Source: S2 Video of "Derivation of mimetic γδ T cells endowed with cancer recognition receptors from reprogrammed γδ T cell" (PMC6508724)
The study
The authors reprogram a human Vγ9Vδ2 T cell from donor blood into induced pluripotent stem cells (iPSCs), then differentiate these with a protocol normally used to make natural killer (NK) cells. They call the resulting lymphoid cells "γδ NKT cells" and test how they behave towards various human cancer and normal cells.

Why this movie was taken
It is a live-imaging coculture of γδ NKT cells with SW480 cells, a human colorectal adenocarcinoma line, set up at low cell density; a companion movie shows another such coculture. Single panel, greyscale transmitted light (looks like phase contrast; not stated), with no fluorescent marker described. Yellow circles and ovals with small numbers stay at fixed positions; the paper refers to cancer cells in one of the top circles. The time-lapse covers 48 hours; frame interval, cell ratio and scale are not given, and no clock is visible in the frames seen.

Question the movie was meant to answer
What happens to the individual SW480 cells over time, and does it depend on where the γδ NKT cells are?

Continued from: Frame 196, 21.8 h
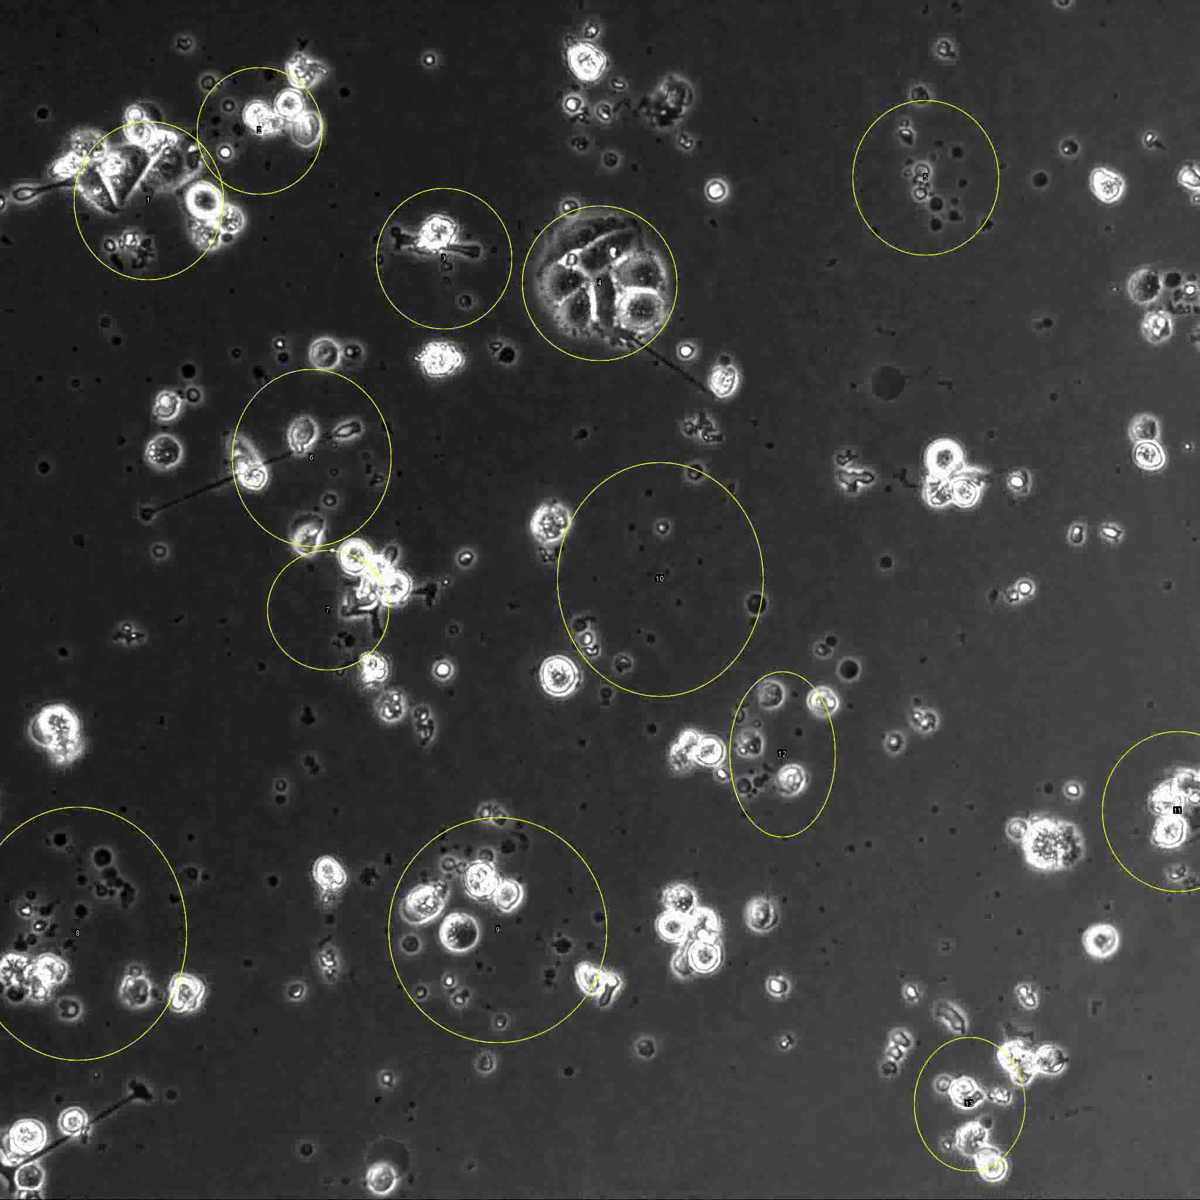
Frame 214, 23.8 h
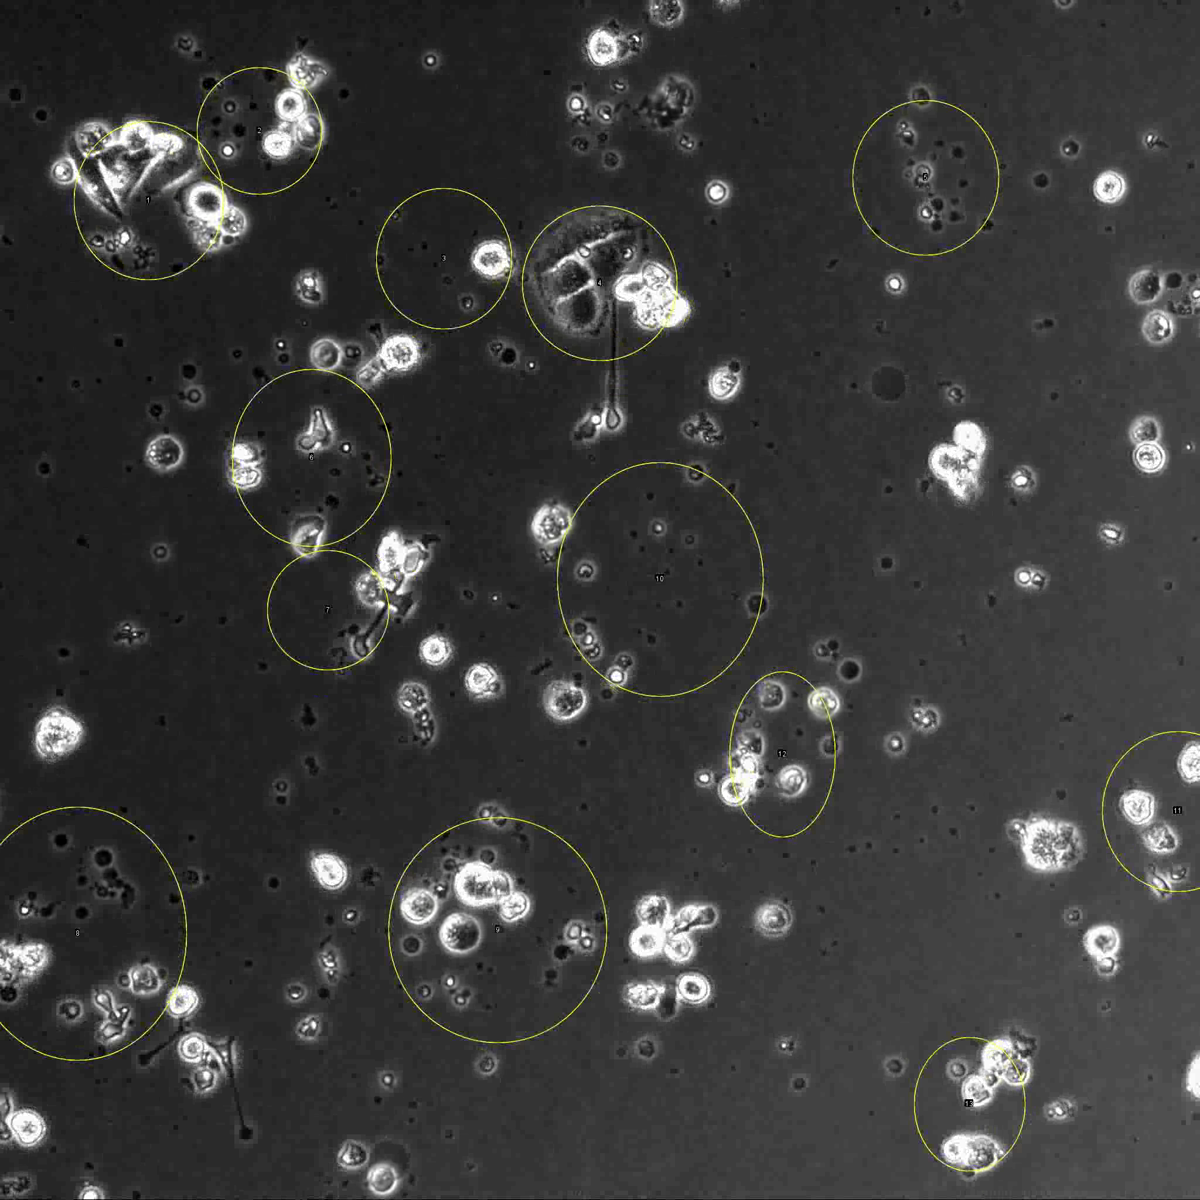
Lymphoid attack now breaks through in island 4, the tumour's best refuge. Long, thin cells lie against its lower margin from 21.8 h, yet the carcinoma cells keep their sharp borders until 22.7 h. By 22.9 h one daughter of the three-way division collapses into a bright, lobed mass and by 23.1 h the one beside it follows, while the cells opposite stay spread. Such abrupt collapse after prolonged contact fits granule-triggered apoptosis, although daughters of a three-way division may also be unfit. The cluster probably mixes dying cells with lymphocytes, since a long process still extends from it at 23.8 h. Completing mitosis gave these cells no lasting protection.

Island 3 shows how bodies may be moved. The footed form beneath its compact body stretches in both directions until one end reaches island 4's near margin by 22.3 h; at 22.4 h the form is gone, the body has jumped to the facing edge and small bright cells sit on island 4. A lymphoid cell contracting toward its far anchor would do this.

The clump beside island 7 is pulled down towards a remnant and back, leaving round cells behind, as expected from lymphoid towing. Island 1 keeps spread cells.

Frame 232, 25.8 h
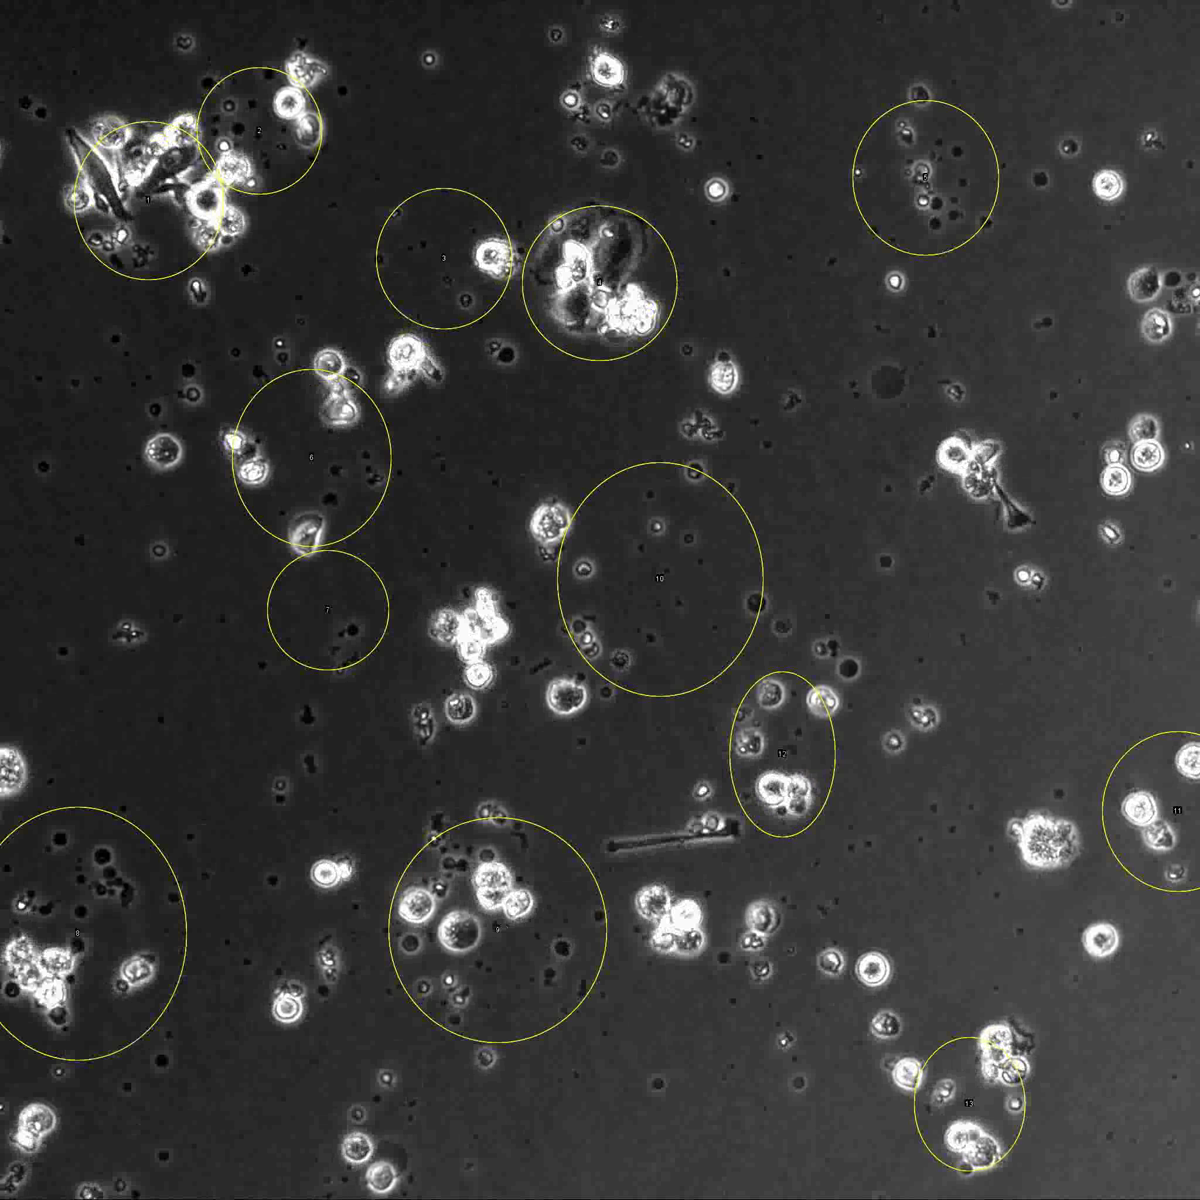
Lymphoid attack now spreads across island 4, following a second approach from the opposite side. An elongated cell reaches the upper margin by 24.0 h and stretches flat along it at 24.4 h, while the carcinoma cells keep their sharp borders. By 24.7 h one flat cell on the far side, from the earlier two-way division, has given way to a bright, granular body. That body then shifts over the sheet toward its centre, so it partly covers flat tissue, and at 25.8 h spread cells remain above it and one below. Single-cell loss after contact again fits delayed killing, although the body could include a lymphocyte. The earlier cluster leaves the margin and returns, as lymphoid towing would produce.

In island 2, a bright, granular body with a small cell attached moves to island 1's edge by 25.6 h, probably dragged. Island 1's spread cells narrow, suggesting weakening attachment.

The clump near island 7 retracts its long processes by 24.8 h and joins nearby round cells, so lymphocytes probably gather loosened remains as well as scatter them.

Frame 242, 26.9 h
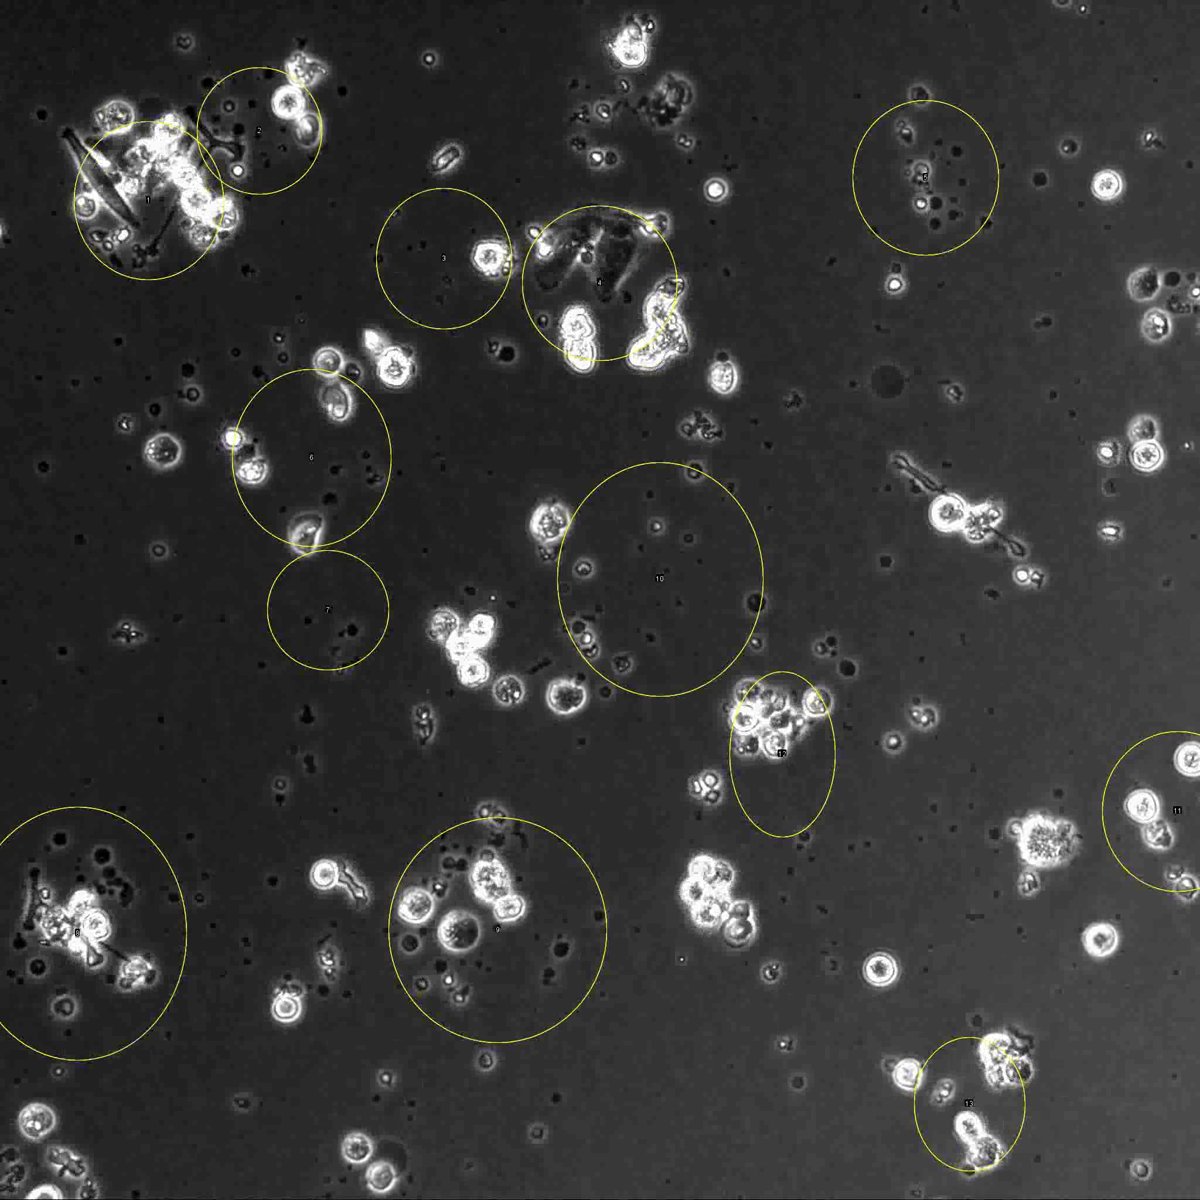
Lymphoid cells now pull loosened cells off island 4. The bright body on the sheet shifts to one side by 26.0 h, sweeps to the lower margin by 26.6 h and resolves into abutting bright cells, while the last flat cell of the lower half is lost between 26.0 and 26.7 h. Two carcinoma cells above still share a sharp border, and small cells now sit at both upper corners.

Beside island 1, a smooth round cell that had stayed refractile for hours is touched by the body arriving from island 2 at 25.8 to 25.9 h; at 26.0 h it is smaller and granular. Collapse within about ten minutes of contact suggests a hit from a lymphocyte in that body, although a small cell had also been attached since 25.6 h.

Island 12 gives clearer evidence for towing. The stretched lymphoid cell beside it disappears by 26.0 h as the lower clump gains a tail, and that clump then joins the round cells above. Another clump, between islands 9 and 12, absorbs nearby round cells, so scattered remains are still being gathered.

In island 1, bright masses cover or replace much of the spread tissue, leaving one obvious narrow, flat cell; island 4 shows that covering alone does not prove death.

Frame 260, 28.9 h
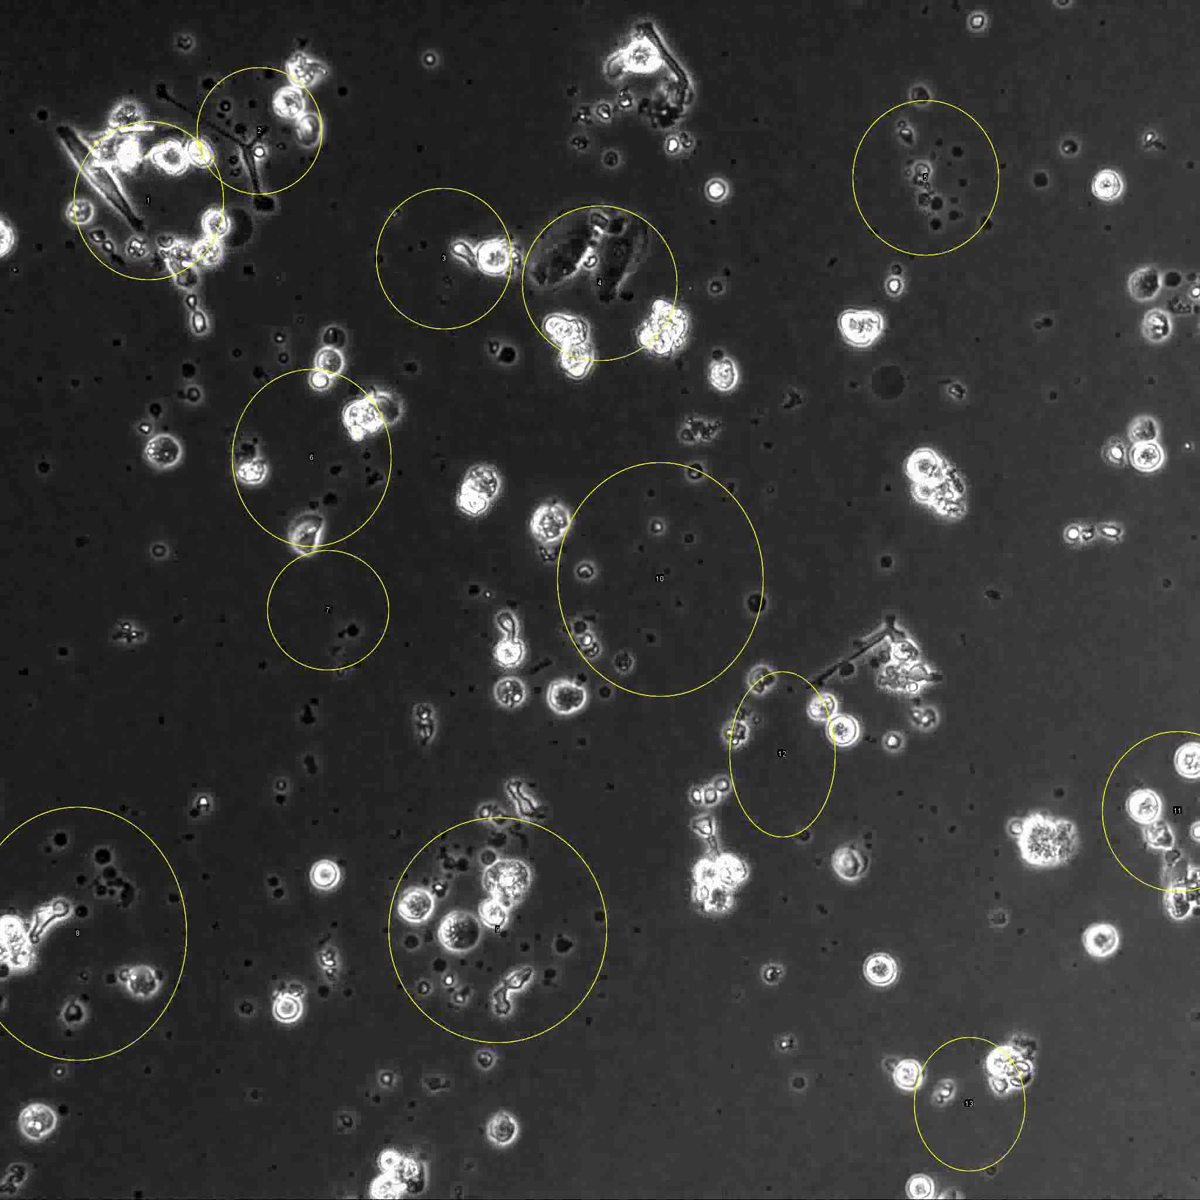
Lymphoid cells now mostly redistribute loosened, probably dying tumour cells, and reveal what survived beneath them. In island 1, the bright masses draw apart to the top and lower edge by 28.9 h, exposing mostly bare dish and one narrow, flat carcinoma cell. Here, unlike in island 4, much of the covered sheet really had been lost.

Island 12 shows the handling most clearly. Its clump shifts to one side by 27.6 h, a stretched lymphoid cell crosses it at 28.2 h, and by 28.9 h a ragged mass lies outside at the end of that long form, with two round cells left behind. Further off, a long process extends from a clump until 27.6 h, then vanishes by 27.9 h as the clump compacts, fitting contractile retraction. The clump near island 7 also breaks apart.

In island 4, two flat cells persist although an elongated cell passes their edge around 27.9 h, so contact still does not guarantee prompt killing.

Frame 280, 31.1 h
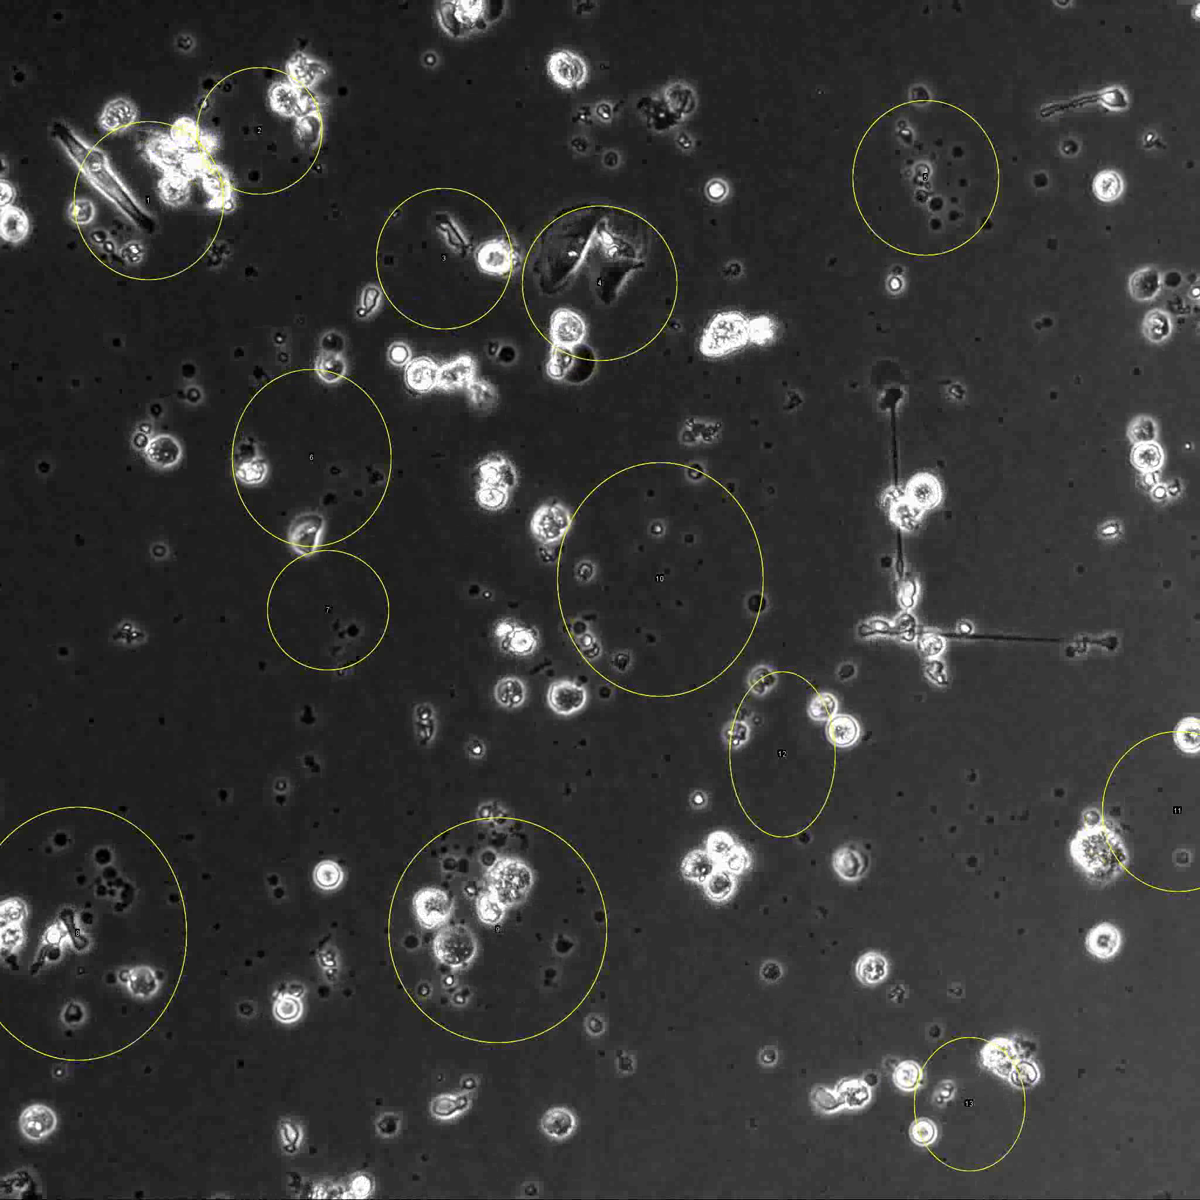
Lymphoid cells continue handling loosened cells, while few attached carcinoma cells remain. Beside island 12, a long form separates from the ragged mass by 29.2 h and keeps a foot at each end, so it is probably a whole stretched lymphocyte. A long form rejoins the mass by 29.7 h, shortens by 30.0 h, then spans many cell diameters by 30.8 h. Such rapid cycles of extension and shortening fit cytoskeletal adhesion and contraction. By 31.1 h the mass has loosened into small bodies, so I may have mistaken lymphoid cells, at least partly, for tumour remains.

Island 11 is nearly emptied: a granular clump reaches its edge by 29.2 h, and most of its round cells are gone by 31.1 h, probably pulled away.

In island 4, a bright mass departs by 30.0 h. Two carcinoma cells stay attached, but one narrows beneath or beside a small bright body, suggesting weakening adhesion. Island 1's spindle-shaped cell also persists as the loose clumps beside it merge.

